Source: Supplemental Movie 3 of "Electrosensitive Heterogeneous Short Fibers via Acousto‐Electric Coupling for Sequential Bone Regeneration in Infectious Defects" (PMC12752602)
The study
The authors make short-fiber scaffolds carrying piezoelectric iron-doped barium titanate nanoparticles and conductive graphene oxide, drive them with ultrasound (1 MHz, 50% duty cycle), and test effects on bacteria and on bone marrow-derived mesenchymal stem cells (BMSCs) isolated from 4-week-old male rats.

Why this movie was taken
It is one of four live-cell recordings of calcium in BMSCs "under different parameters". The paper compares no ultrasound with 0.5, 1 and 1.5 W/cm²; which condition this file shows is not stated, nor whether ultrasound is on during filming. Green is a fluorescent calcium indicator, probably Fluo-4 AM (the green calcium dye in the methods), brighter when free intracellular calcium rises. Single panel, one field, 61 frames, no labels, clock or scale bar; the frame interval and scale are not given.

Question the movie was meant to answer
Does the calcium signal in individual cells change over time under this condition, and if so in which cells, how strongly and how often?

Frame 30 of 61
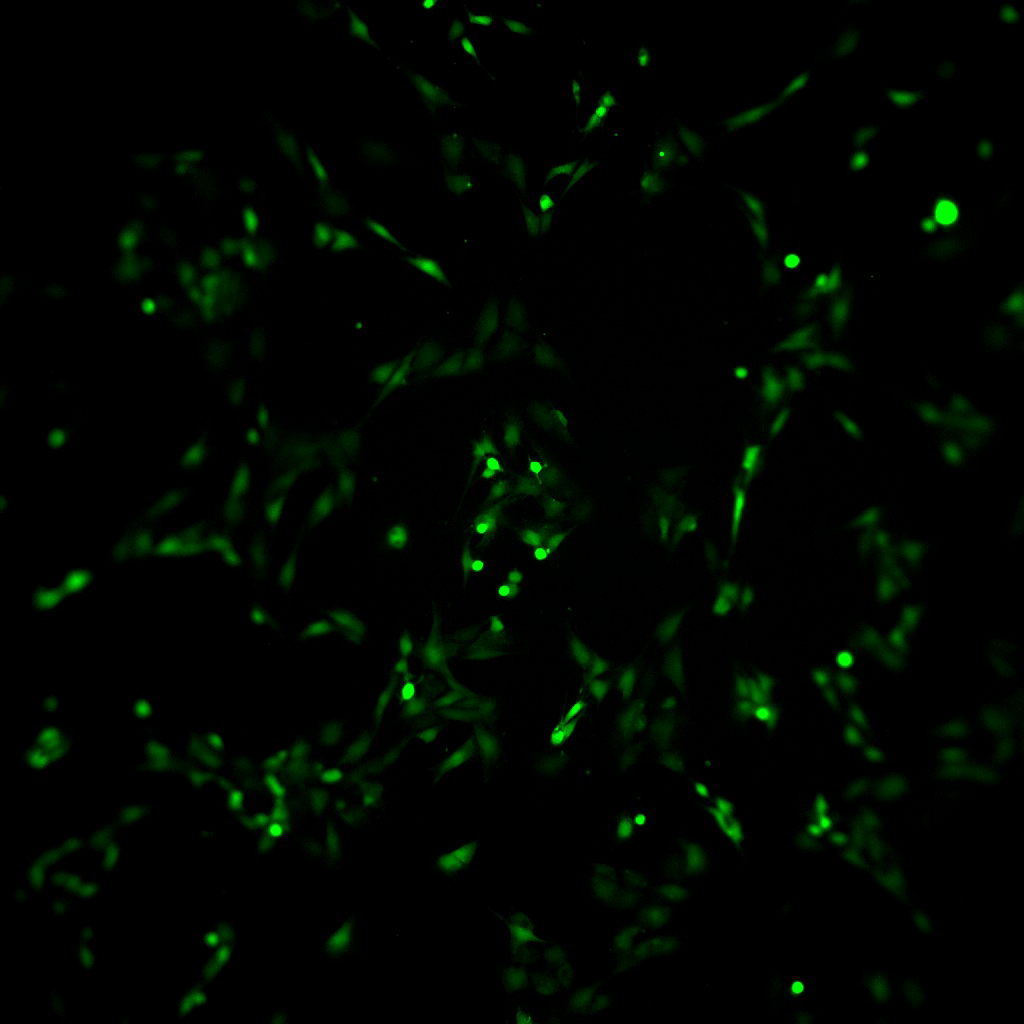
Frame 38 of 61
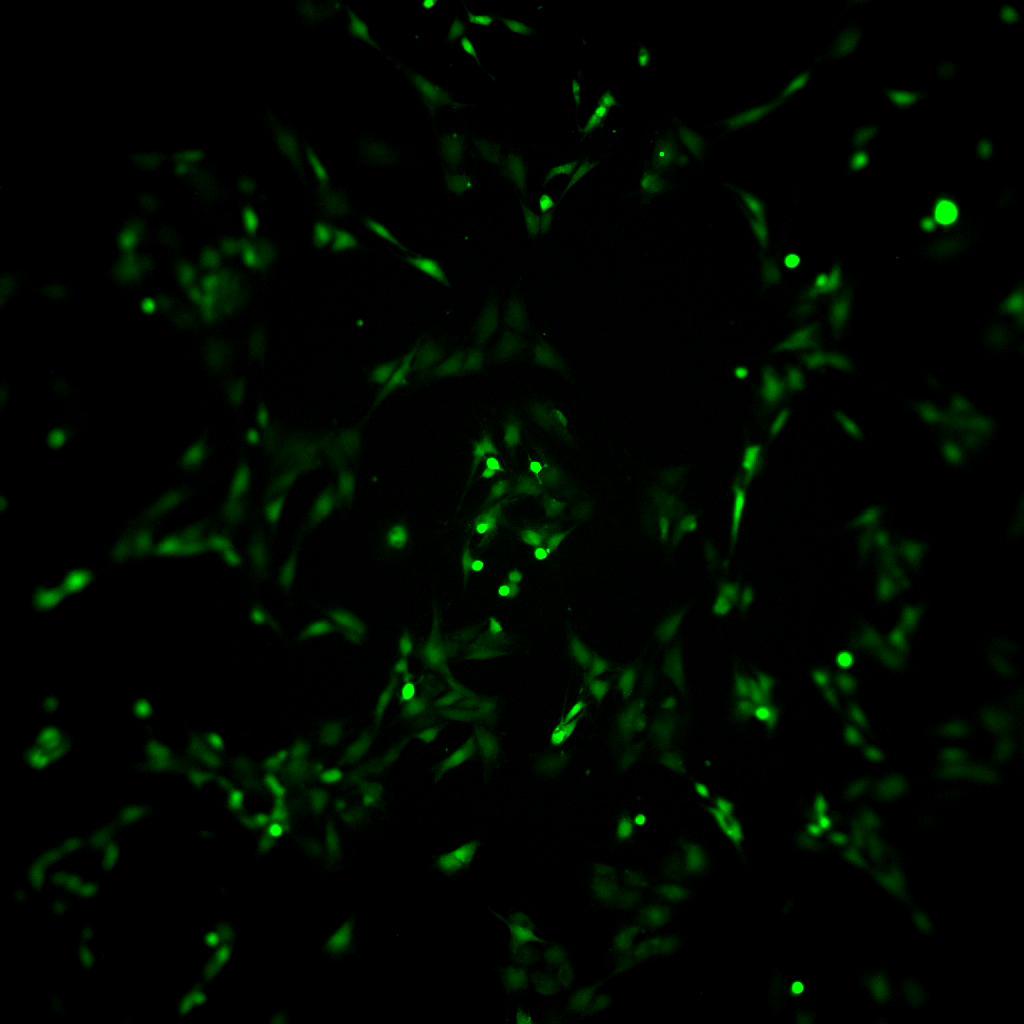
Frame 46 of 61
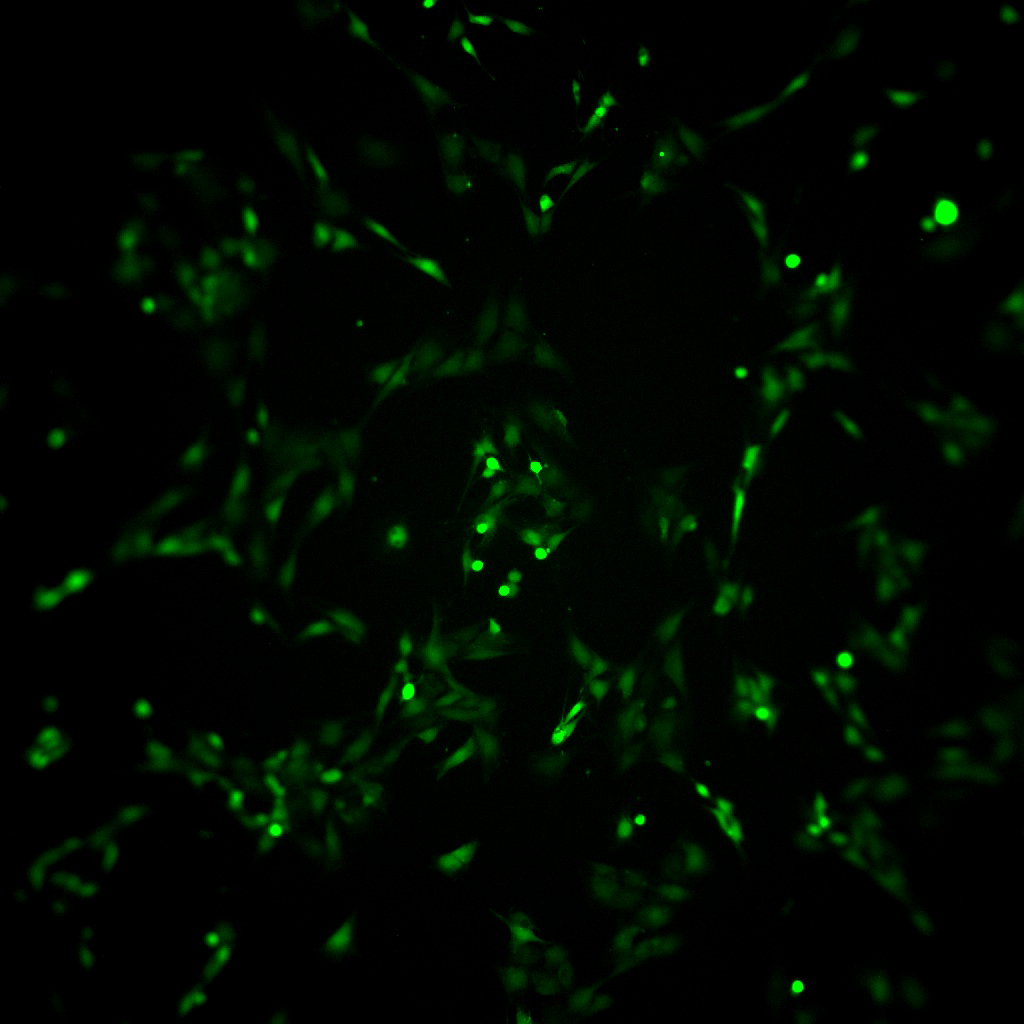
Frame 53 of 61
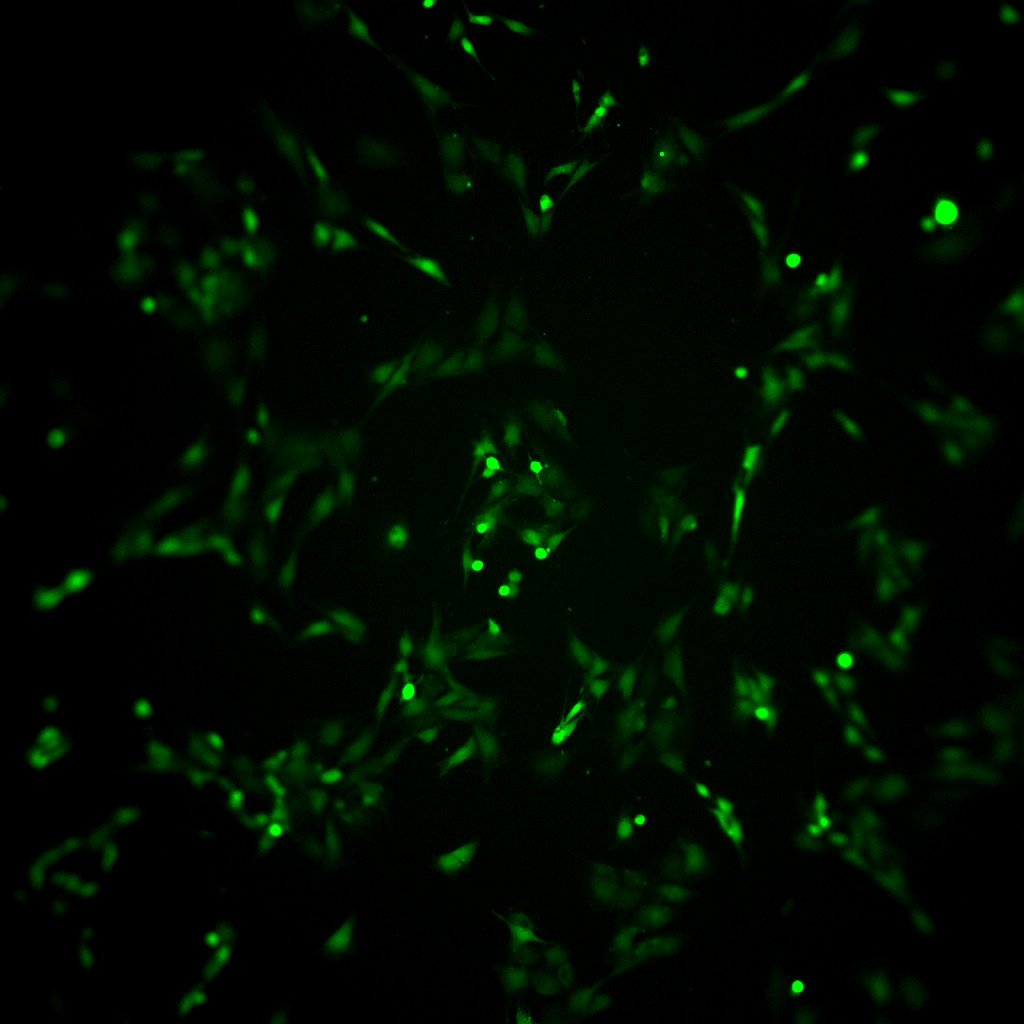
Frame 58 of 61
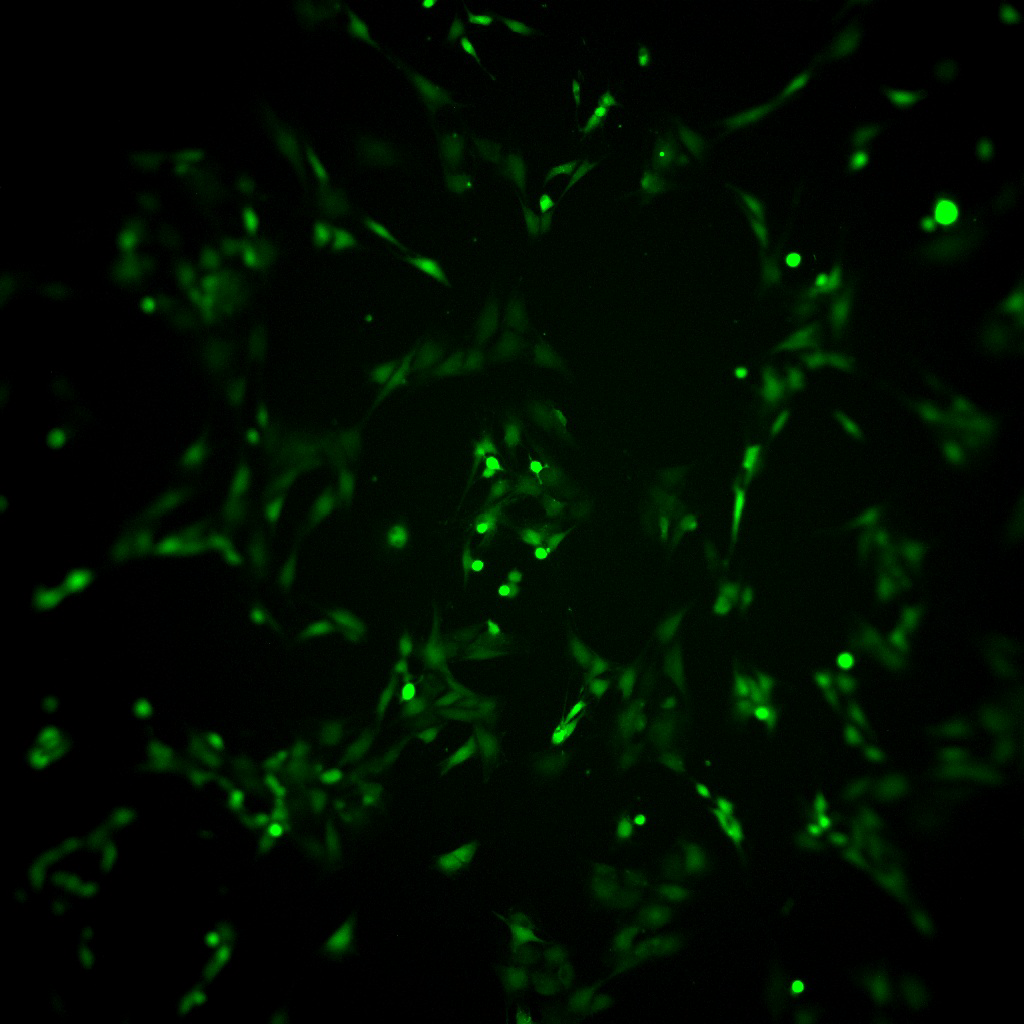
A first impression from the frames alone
One cell lets go abruptly after a long quiet period, shortens into a bright wedge, and neither respreads nor rounds up. Seen: the cell keeps its form and place to about frame 24. It then slides away from the rounded pair, draws into a small pointed wedge by about frame 33, and stays compact and brighter to frame 61, while neighbours on all sides stay spread. Established: loss of an adhesion under actomyosin tension gives a fast recoil, and high calcium can activate myosin through calmodulin and MLCK. Inference: the sudden start and later standstill look more like failure of one anchor followed by a new force balance than continuous crawling or death. Lasting brightness could be concentrated dye and overlap with the neighbour, or sustained calcium. No clear transient precedes the movement, so calcium may be a result of the recoil or not involved.

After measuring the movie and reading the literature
Sudden cell recoil that resembles a calcium rise
After sitting still, one stem cell suddenly draws back and packs into a bright wedge; its brightest point nearly doubles while its estimated total light changes little over the recoil, so most of that brightening is probably packed dye and not a calcium rise.

What cannot be tested comes first: there is no adhesion, myosin, volume or ratiometric marker, no frame interval and no label for ultrasound. The cause of this event is therefore inference.

What is seen is clear, in one cell. For 23 frames its centre wanders by less than a tenth of a pixel. It has a tapered tip towards two rounded cells, a thin right filament and a left connection. At frame 24.5 it lets go: the tip and filament are drawn in while the left connection remains, and the body follows a decelerating curve, 8.4 pixels with a time constant of 3.5 frames, then creeps 0.13 pixel per frame to the end. Surroundings stay within about 0.1 pixel. The first reader was right about the event, though the cell never fully stands still.

Does the brightening mean calcium? Packed dye conserves total light. Peak brightness rises 1.9-fold and area falls 30%, while total light changes by 5%, or -12% to +15% across mask choices up to frame 38; 98 control objects scatter as widely. Nothing brightens beforehand. So packing probably explains most of the brightening during the recoil. Two results limit this. Late total light rises to 1.05-1.35 times baseline while the control median falls 6%; the field offset drifts, so a late calcium rise is neither shown nor excluded. And the positive control is weak: five Movie 4 spots change 1.3- to 2.4-fold, but only three are stationary and none is proven calcium.

Failed anchors followed by recoil fit the abrupt start, lost processes and fixed neighbours. Active retraction remains possible. The behaviour is known: mesenchymal tails are described as releasing abruptly and rather passively (PMC10881163), cut stress fibres retract along such a curve (PMC4559901), and partial adhesion loss triggers active rounding in HeLa cells (PMC10165398).

Retractions recur in 1 of 3 other movies: Movie 1, in 3 of 3 windows viewed closely. One spike there fits the same curve; two other tracking attempts failed. Of four Movie 1 windows, two brighten about 2- and 4-fold at the peak with total light within 20%, one does not brighten at the peak and one loses half its light. Packing is therefore supported in 3 of 5 regions, not in general. Movies 2 and 4 showed no recoil in the views inspected.

The paper cites the movies for calcium oscillations only. Figure 7 relies on ratio and line-scan data; ratios should be less sensitive to packing, so its claim is not overturned. Scoring retractions per field with a ratiometric or volume dye would decide whether they matter.

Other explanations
1) Calcium rise drives contraction. For: calcium influx promotes focal adhesion disassembly (PMC7159923, search result only); target light rises late. Against: no precursor; total light changes little through frame 38. Positive control is imperfect: 5 of 5 Movie 4 spots show 1.3-2.4x changes, but only 3 of 5 are stationary (centroid shift 0.7-1.1 px; two shift 4.5-4.7 px), and none is proven to be calcium. No synthetic calcium rise was added to the target. A rise of <=15% or shorter than a frame is open. ~0.12 as main cause; late, secondary calcium rise ~0.3. 2) Active regulated retraction. Kinetics cannot separate it from passive recoil, particularly the creep. ~0.15 as whole explanation, ~0.4 as part of the slow phase. 3) Culture-wide detachment stress as upstream cause. Movie 1 shows many retractions, but conditions are unlabelled and the stress is untested. ~0.35. 4) Stage, focus, splice or display artefact of the movement: neighbours fixed, no field jump at frame 24. <0.02. 5) Loose drifting cell: decelerating path and retained left connection argue against. ~0.03.

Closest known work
Nearest opened: PMC10881163 states that mesenchymal tail retraction is rather abrupt and often appears passive through release of adhesions; same behaviour, but no dye-light accounting. PMC4559901 (opened): laser-cut stress fibres retract along a Kelvin-Voigt exponential; same curve form, but a cut fibre, not a spontaneously releasing cell. PMC10165398 (opened): partial adhesion loss by Accutase drives ROCK-dependent rounding of HeLa cells over ~15 min; related chain, but enzyme-induced and ending round. Search results only, not opened: PMC7159923 (calcium and adhesion disassembly), PMC6820801 (ultrasonic detachment of cultured cells), PMC8901740 and PMC2763293 (ratiometric correction). Left as new: only this instance in this dataset, with near-conserved dye light during the recoil.

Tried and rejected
Drift and splice: not the cause. Synchronous neighbour response: traces follow the slow field offset, no transient seen. Raw window sum rises, but so does the neighbour window, so it was not used. Tip tracking of two processes in Movie 1 cluster C failed. Movie 1 windows C and D did not show the packing pattern. Mover counts were not validated by eye. Ranking by ultrasound condition impossible because files are unlabelled.

